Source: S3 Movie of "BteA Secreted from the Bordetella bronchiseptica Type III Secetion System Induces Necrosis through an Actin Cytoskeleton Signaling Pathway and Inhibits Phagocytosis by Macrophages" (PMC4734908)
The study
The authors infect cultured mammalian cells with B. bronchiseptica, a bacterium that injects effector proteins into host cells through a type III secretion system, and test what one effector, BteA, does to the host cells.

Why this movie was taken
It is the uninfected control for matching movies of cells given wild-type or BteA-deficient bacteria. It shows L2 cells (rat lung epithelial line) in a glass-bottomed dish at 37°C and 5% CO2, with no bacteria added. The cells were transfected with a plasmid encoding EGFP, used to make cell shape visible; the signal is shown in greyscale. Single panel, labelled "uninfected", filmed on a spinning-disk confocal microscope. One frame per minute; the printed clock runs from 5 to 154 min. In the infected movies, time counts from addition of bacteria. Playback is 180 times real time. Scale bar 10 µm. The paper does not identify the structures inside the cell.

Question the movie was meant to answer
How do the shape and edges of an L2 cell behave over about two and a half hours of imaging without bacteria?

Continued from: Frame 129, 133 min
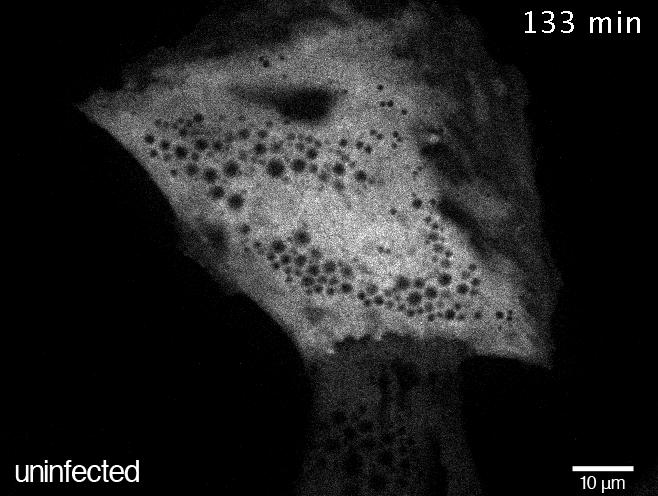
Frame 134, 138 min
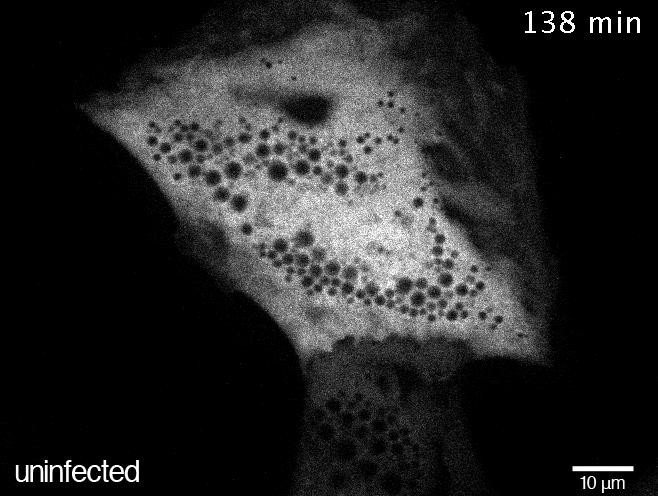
The cell is mainly re-sorting small compartments and closing in on the pocket while its outline stays anchored. The file beside the lower right-hand bay loosens from a tight line into a sparser, uneven row, mostly by 136 min. Near the lower right corner, a close pair separates and a faint compartment appears about 3-4 µm nearer the corner. Short cytoskeletal transport would fit, though focus makes identities uncertain. The large compartments move together by only about 0.5 µm, without evident fusion.

The cell body brightens while the right lamella and long-edge skirt dim, which fits a slightly deeper focal plane rather than lamellar retraction. The bright spot by the bay is lost too, as expected of a fold close to the glass, though withdrawal is possible.

The pocket loses about a third of its area, mostly as its tip-side tail fills, and shifts up to 1 µm toward the presumed nucleus; cytoplasmic thickening would do this, with some help from focus. Across the scalloped border, some of the dim cell's compartments move about 2 µm toward our cell while the EGFP step persists, so the two cytoplasms still appear separate.

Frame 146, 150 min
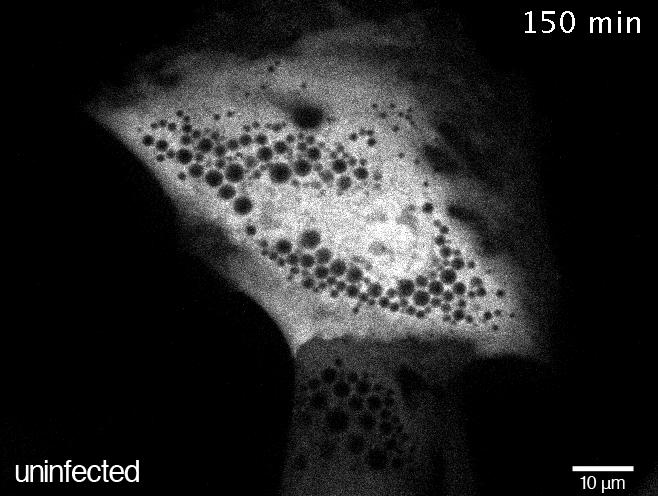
The cell continues to close in on the pocket and pushes out again where its upper right-hand corner used to be. From about 142 min a short stretch of that margin advances about 3-4 µm, while the lamella as a whole dims, so focus is unlikely to have created it; local actin-driven protrusion fits. The pocket narrows gradually from about 7 to 5 µm, moves roughly 1 µm toward the presumed nucleus, and its tip-side tail partly fills. Cytoplasmic thickening or flow would fit, but the upper margin and right lamella dim together, suggesting a deeper focal plane that could narrow a slope-walled gap too.

Large compartments shift only about 0.5-1 µm without evident fusion. The small ones beside the lower right-hand bay realign into a file by 142 min, so the loosening I described was temporary; short cytoskeletal movements could do this. Dark patches persist in the smooth centre, still consistent with nucleoli.

The dim cell is more active: its compartment cluster moves as a group about 4-5 µm toward our cell. The border becomes smoother, through junction remodelling or the focal change, yet its EGFP step persists, arguing against fusion.

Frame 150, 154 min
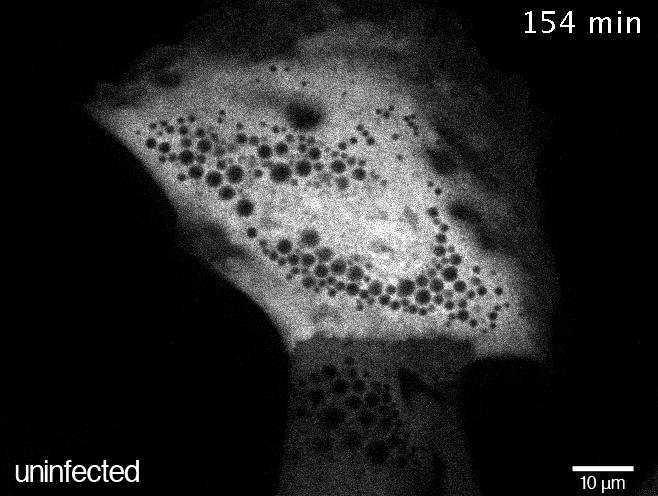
The cell ends the recording still spread, while small compartments keep moving inside it. Between the two right-hand bays, one appears to cross into the file at 153 min and travel toward the upper margin, roughly 3 µm in two minutes, while its neighbours barely shift. That selectivity suggests motor transport along the cytoskeleton rather than bulk flow, though one-minute sampling leaves its identity uncertain. Large compartments move about 0.5 µm or less, without evident fusion.

The pocket stops narrowing as the upper margin and right lamella become slightly clearer, so some of the narrowing at 150 min was probably focal. The renewed bulge of the upper right margin is still there. The dim cell's compartments advance only about 1 µm more, and the EGFP step persists.

Over two and a half hours, this cell kept its spread form while its edges were remodelled strongly: the upper margin protruded by about 12 µm or more and partly withdrew, the upper right-hand corner was lost and later pushed out again, the lower edge receded, and only the lower right corner stayed fixed. It neither rounded up nor lost its EGFP, giving a one-cell baseline of stable spreading with active edges and a very probably intact membrane.

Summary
This L2 cell stays spread while its edges protrude and withdraw, probably through local actin-driven protrusion set against adhesion and contractile tension. From about 12 to 48 min its thin upper margin advanced at roughly 0.3 µm/min, by 8-12 µm or more, partly out of the field. The nucleus and its compartment ring followed by about 6 µm, and the lower edge receded by about 9 µm, by roughly 90 min: the cell body shifted toward its protruding side. The upper right-hand corner retracted about 5 µm between 48 and 84 min, and parts of the upper margin drew back 5-6 µm between 109 and 125 min. A thin region beside the tip shrank from a wide bay to a pocket about 5 µm across.

Large EGFP-excluding compartments drifted with the nucleus, without evident fusion; some small ones moved micrometres within minutes. A dimmer strand proved very probably to be a neighbouring cell: its compartments advanced and it broadened to a contact about 30 µm wide, with a sharp EGFP step visible from about 105-109 min.

EGFP dimmed at 8 min and gradually after about 99 min. It recovered partly by 9 and largely by 17 min, and again by 133 min. Focal shifts explain this better than leakage.

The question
Over about 150 min the cell never rounded or collapsed, and its membrane was very probably intact. Its visible footprint stayed at about 3,500-4,000 µm². Its edges, however, were far from fixed: the upper margin moved by at least 12 µm, the lower border with the neighbour receded about 9 µm, and the pointed tip ended about 3 µm inward; only the lower right corner stayed within about 1 µm. The lower end of the long edge first withdrew several micrometres, to about 84 min, then advanced again as the neighbour broadened. The baseline is stable spreading with active, locally reversible edges.

The movie answers clearly for gross shape, as 5, 48, 93 and 154 min show, and for the larger margin movements, which persist through refocusing. It answers only partly for fine edges, notably near 8 and 125 min. It shows mainly one cell and cannot itself reveal BteA's effect. In the matching wild-type movie, the cell shrinks from about 84 min, is blebbing at 138 min and has lost its diffuse EGFP by 142 min; the cell given BteA-deficient bacteria stays spread and filled. In HeLa cells too, BteA causes necrotic ballooning and membrane permeabilisation [PMC11633230]. Nothing like that happens here.

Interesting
1. Both cells contain round, EGFP-excluding compartments. The largest well-isolated ones in our cell measure about 2.5-2.9 µm from 48 to 154 min, so there is no sign of steady growth; apparent size differences follow the focal plane. They could be lipid droplets, endolysosomal vacuoles or lamellar-body-like organelles. Neutral-lipid dye, LAMP1 and ABCA3 labelling with z-stacks would identify them.

2. Some small compartments form files and move while neighbours barely shift, as beside the upper right-hand bay at 105-109 min and between the bays at 152-154 min. That could mean motor transport along cytoskeletal tracks (moderate confidence). Faster 3D imaging with labelled microtubules, then nocodazole or actin inhibitors, would separate it from flow and focus.

3. The cell body moved toward the protruding upper margin while the edge facing the neighbour receded. This could be ordinary migration, or contact could be steering it; one cell cannot say which came first. A membrane dye, cadherin and adhesion labelling and z-stacks, comparing cells with and without neighbours, would separate them; photobleaching one cell would test for cytoplasmic continuity.

